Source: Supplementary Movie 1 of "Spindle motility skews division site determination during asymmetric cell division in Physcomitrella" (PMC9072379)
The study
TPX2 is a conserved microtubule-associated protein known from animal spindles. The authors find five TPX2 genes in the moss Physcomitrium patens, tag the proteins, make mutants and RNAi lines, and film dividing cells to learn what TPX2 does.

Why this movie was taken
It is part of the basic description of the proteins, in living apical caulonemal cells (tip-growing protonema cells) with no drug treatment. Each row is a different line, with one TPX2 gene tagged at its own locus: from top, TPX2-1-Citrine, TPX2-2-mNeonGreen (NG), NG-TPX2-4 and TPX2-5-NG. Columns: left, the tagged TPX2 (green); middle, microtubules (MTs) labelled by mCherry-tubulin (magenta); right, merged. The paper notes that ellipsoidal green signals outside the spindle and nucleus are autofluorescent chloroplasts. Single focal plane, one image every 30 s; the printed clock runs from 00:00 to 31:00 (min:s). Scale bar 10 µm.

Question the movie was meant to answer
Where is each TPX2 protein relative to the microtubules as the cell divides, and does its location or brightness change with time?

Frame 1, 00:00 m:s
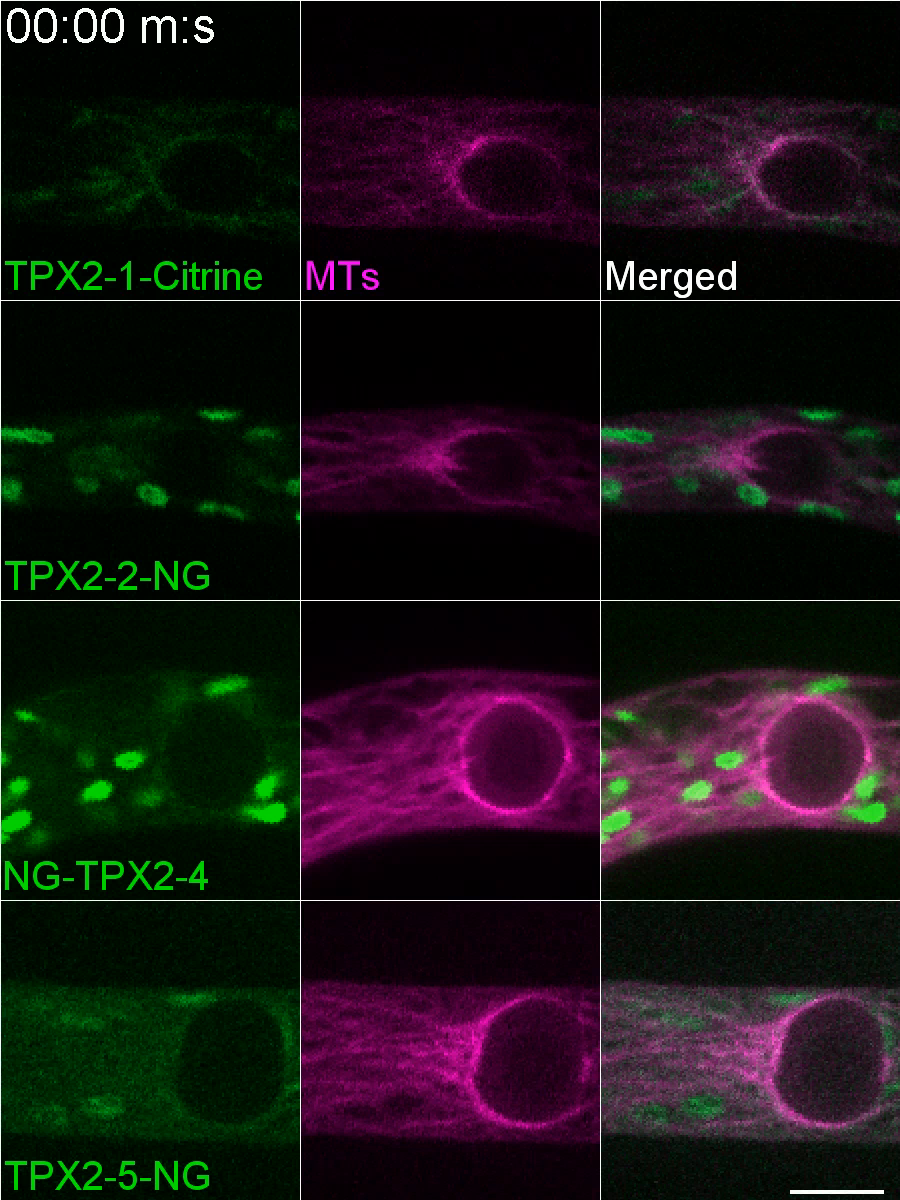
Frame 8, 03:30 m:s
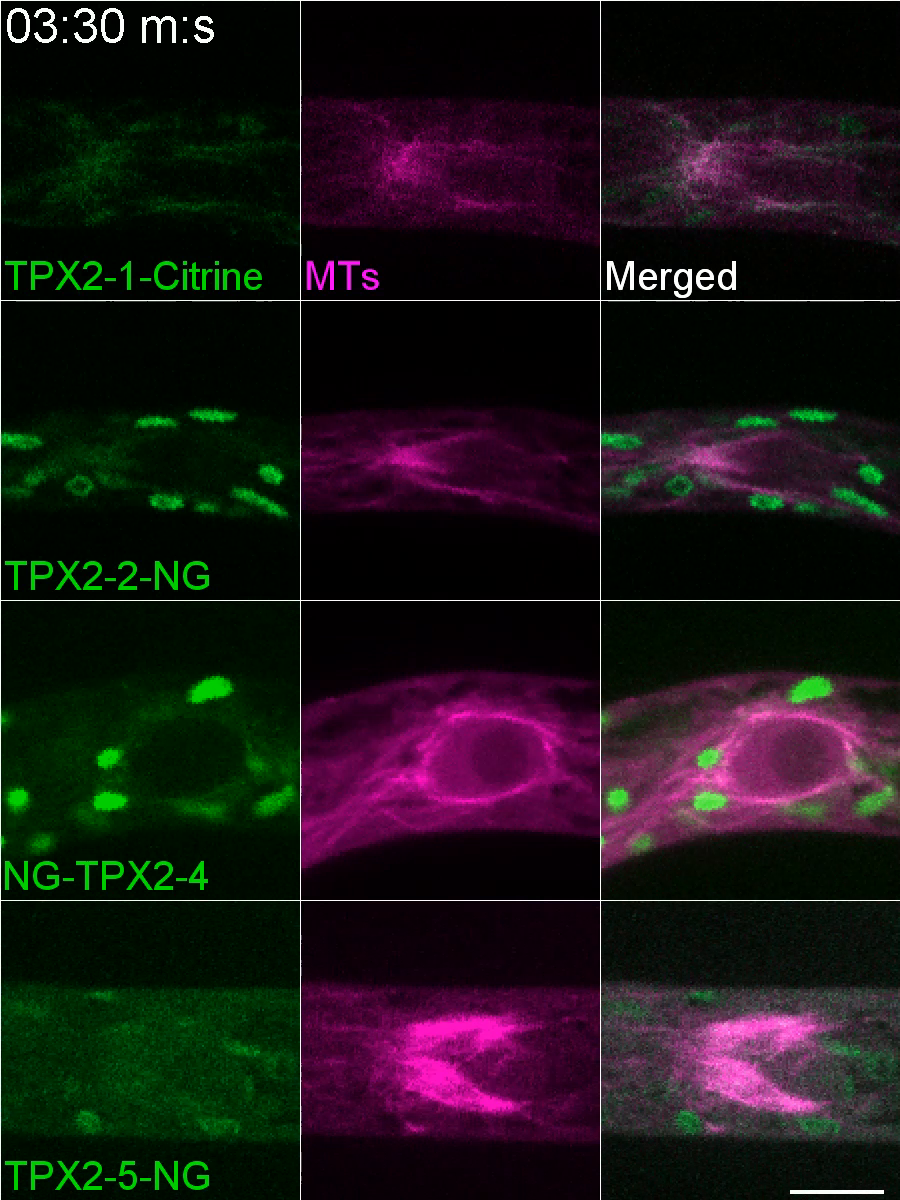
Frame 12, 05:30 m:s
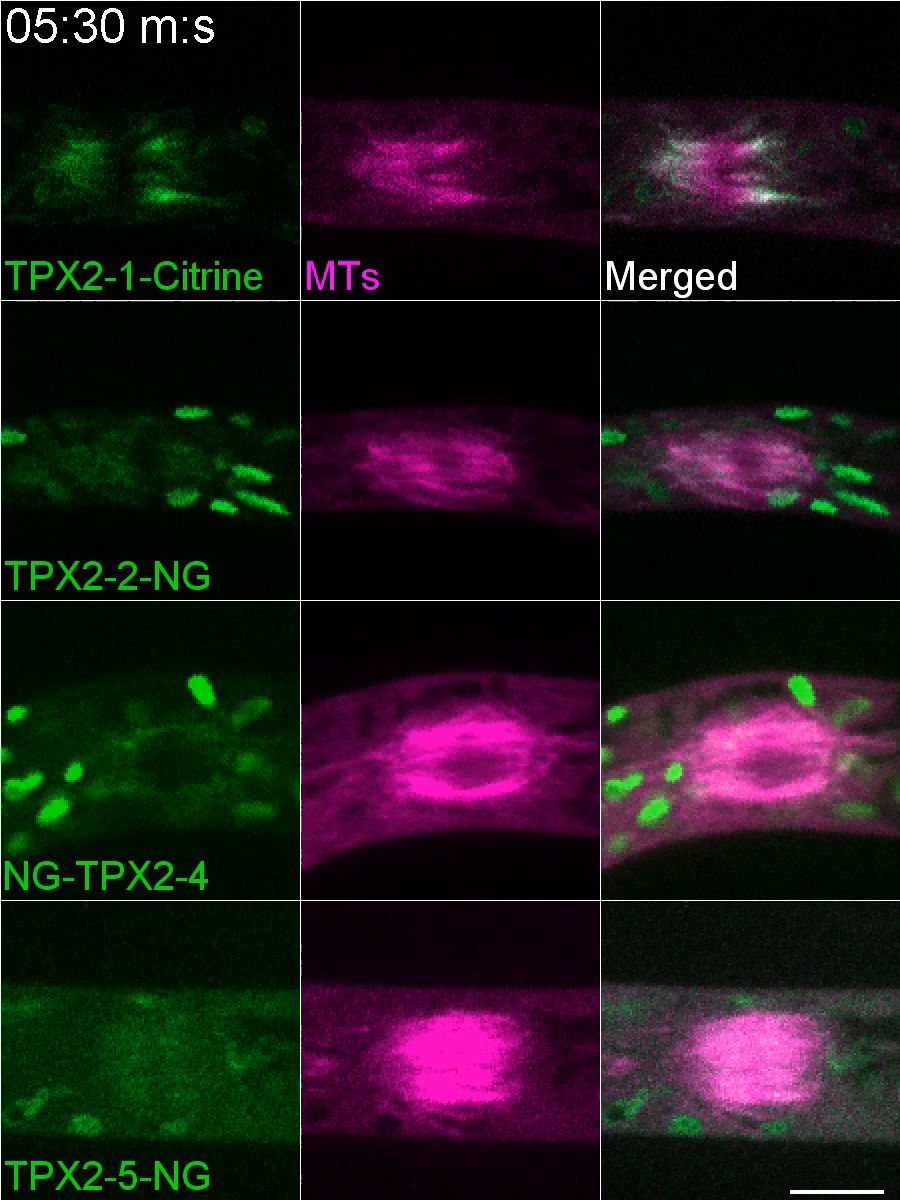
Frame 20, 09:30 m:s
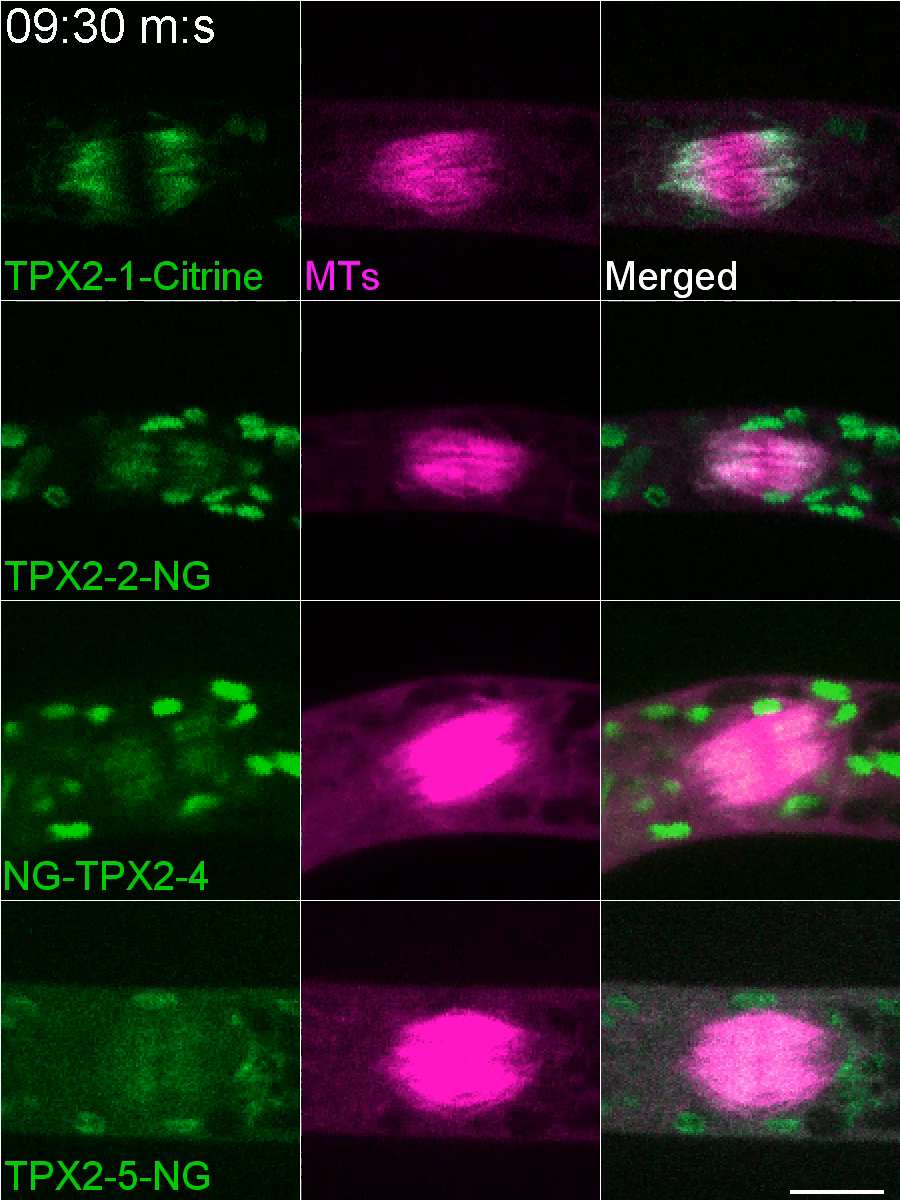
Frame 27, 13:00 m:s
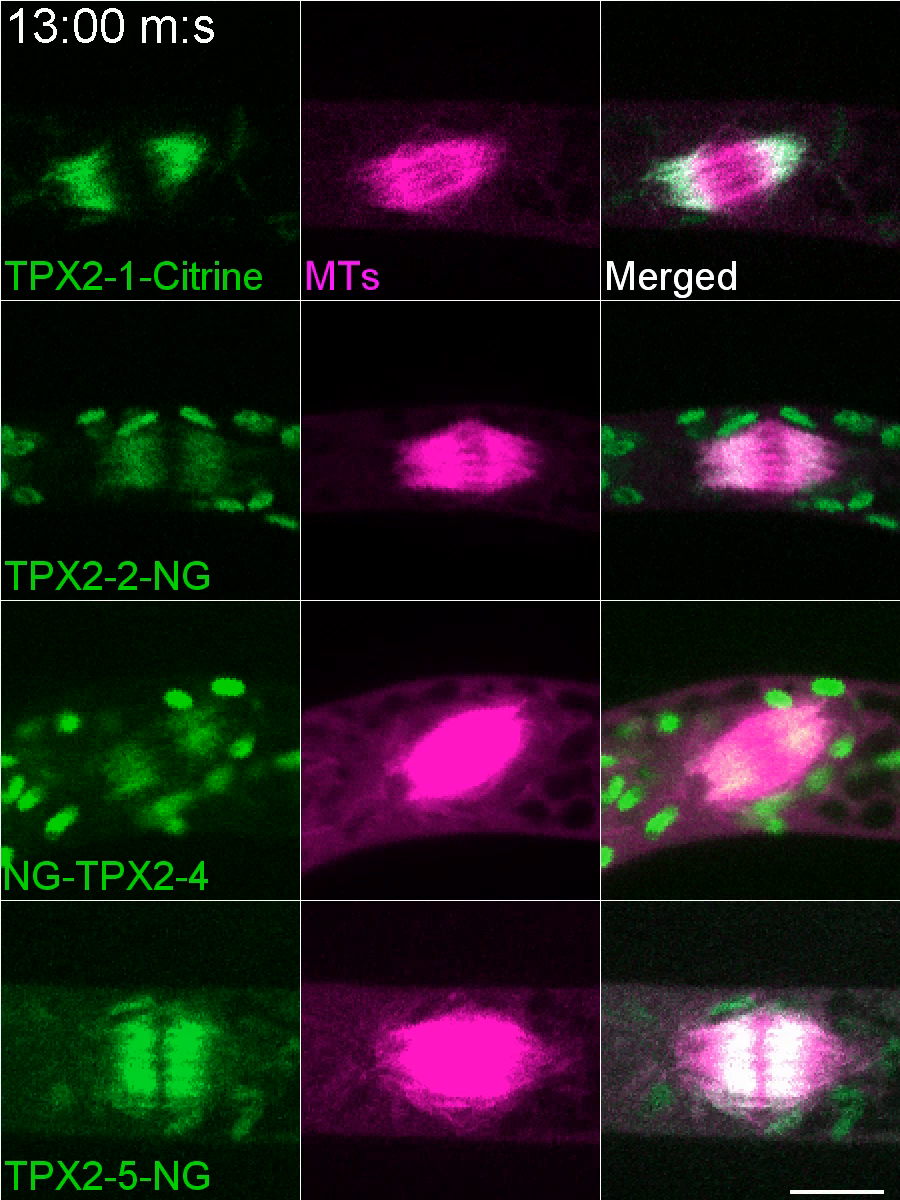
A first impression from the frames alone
The division plane inherits a spindle displacement rather than the starting nuclear position. Seen: each spindle forms several micrometres toward the side with the microtubule focus, and each phragmoplast then assembles near that spindle, so the plane ends away from where the nucleus began. Established: moss protonemata lack a preprophase band. Inference: spindle positioning during assembly may itself set the division site, so a TPX2 that anchors or restrains the spindle could set daughter cell sizes. This goes beyond localisation and is a testable role for the proteins.

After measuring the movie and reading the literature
Moss spindle shifts tipward; new wall follows
In 4 of 4 filmed moss tip cells the spindle settles about 4-8 µm from where the nucleus started, towards the side the paper calls apical, and the new wall forms on that side too; but only 1 of 4 planes stayed at the metaphase spindle position, nothing was displaced to test cause, and spindle position setting the wall is already the source paper's main conclusion in another cell type.

First, what could not be tested: nothing in this movie displaces the spindle, so whether its position sets the wall in tip cells remains open, and the drift test works in only two of the four cells.

When a moss tip cell enters mitosis its nucleus carries a cap of microtubules on one side, which the paper identifies as apical. In 4 of 4 cells the cap is on the left, and spindle and phragmoplast form left of where the nucleus began. From first-frame nucleus to metaphase spindle the centre moves about 7-8, 4, 6 and 8 µm; to the late phragmoplast, about 9-10, 4, 10 and 10 µm. The curved walls of rows 2 and 3 stay within 0.7 µm through frame 30, and the same fit rejects an imposed 4 µm shift. Rows 1 and 4 are too straight, and late fits are inconsistent.

Three measurements go against the simple description. The nucleus is already travelling before its envelope breaks, clearly in 2 of 4 (1.3 and 2.2 µm), so the first frame is an arbitrary reference. The spindle first assembles beside the cap and partly recentres in 2 of 4, by 2.8 µm in row 2. And the phragmoplast stays at the metaphase position in only 1 of 4; the others move on by 2.0, 4.3 and 2.0 µm, the 4.3 being unreliable. "Near the spindle" is fair; "inherits" is too strong.

The simplest account is cap-sided spindle assembly in a cell whose nucleus is still moving, with the phragmoplast forming from the anaphase spindle. The cap as cause is inference. A cortical mark is also possible: myosin VIII gathers at the cortex near the midzone before anaphase in apical cells.

The proposed meaning, that spindle position sets the division site and TPX2 restrains it, is the source paper's headline, shown in gametophore initials; in Movie 3 the mutant spindle moves basally and the phragmoplast follows. In protonema the TPX2 part fares worse: 0 of 85 hypomorph cells show spindle motility, and the Fig. 7a example cells show the offset in control and in all three TPX2-reduced lines, by eye. RNAi cells do misplace spindles, but with other defects.

What is left is an unquantified detail, an apical offset in four tagged-line tip cells, visible in Figs 2 and 7a but not discussed in the passages I read. I found no measurement elsewhere, though one key review could not be opened. Low interest.

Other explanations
1. Spindle position causally sets the division site. Well supported in gametophore initials; untested in this movie, and only 1 of 4 planes stayed at the metaphase position. About 40% that it holds in tip cells.
2. A pre-set cortical site toward which nucleus, spindle and phragmoplast all travel. For: continued phragmoplast drift in 3 of 4; myosin VIII at the cortex near the spindle midzone before anaphase in apical cells. Against: there the accumulation is later and more dynamic than in branching cells. About 20%; not excluded.
3. TPX2 anchors the spindle and sets daughter size in tip cells. Against: no spindle motility in HM1 protonema, 0 of 85; the offset is still present in 3 of 3 TPX2-reduced example cells of Fig. 7a. For: misposition/orientation in 33% (n=17) of RNAi cells, mixed with other defects. About 10% as an explanation of this shift.
4. Stage drift. Excluded for rows 2 and 3 to frame 30; untested for rows 1 and 4 and for late frames. The same direction in all four argues against it. About 5% for the early shift.
5. Focus or tilt of the single plane could bias the oblique late phragmoplasts of rows 1 and 3, not the early shift.
(Rivals 1-3 are not mutually exclusive with the best explanation.)

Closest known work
Nearest: PMC9072379 (source, opened). Same: no PPB, spindle position sets the plane, TPX2 and actin involved. Differs: gametophore initials, and a mutant shift toward the base. What is left as new is only an unquantified apical offset in four tagged-line tip cells.
PMC4171706 (opened, passages): moss protonemata lack a PPB; the phragmoplast is guided to a cortical site marked by myosin VIII, later and more dynamic in apical cells. Differs: guidance, not axial spindle offset.
PMC10469351 (opened, passages; commentary on maize mlks2): nuclear and PPB position determine spindle and phragmoplast position. Contrasting PPB case.
PMC6433463 and PMC12708537 (opened by keyword): nothing on this shift in the passages returned.
PMC9134084 (division-site review): not openable, so prior description there is not excluded.

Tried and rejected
First outline registration included text labels and gave meaningless lower-edge fits; repeated without labels, with imposed shifts as a positive control. The merged-panel outline of row 2 gave scattered, high-misfit results, probably from chloroplasts and the row-edge grid, and was not used. Row 4 upper-edge fits reached -5.1 µm, the limit of the search, on a nearly straight wall: uninformative, so drift there is not excluded. Thresholded nuclear segmentation failed in row 1, and ring or line fits failed in row 2. Movie 7 tracking covers only abnormal cells, and its panels end early. Ten literature searches found no report of the axial offset in tip cells; they cover only open titles and abstracts.

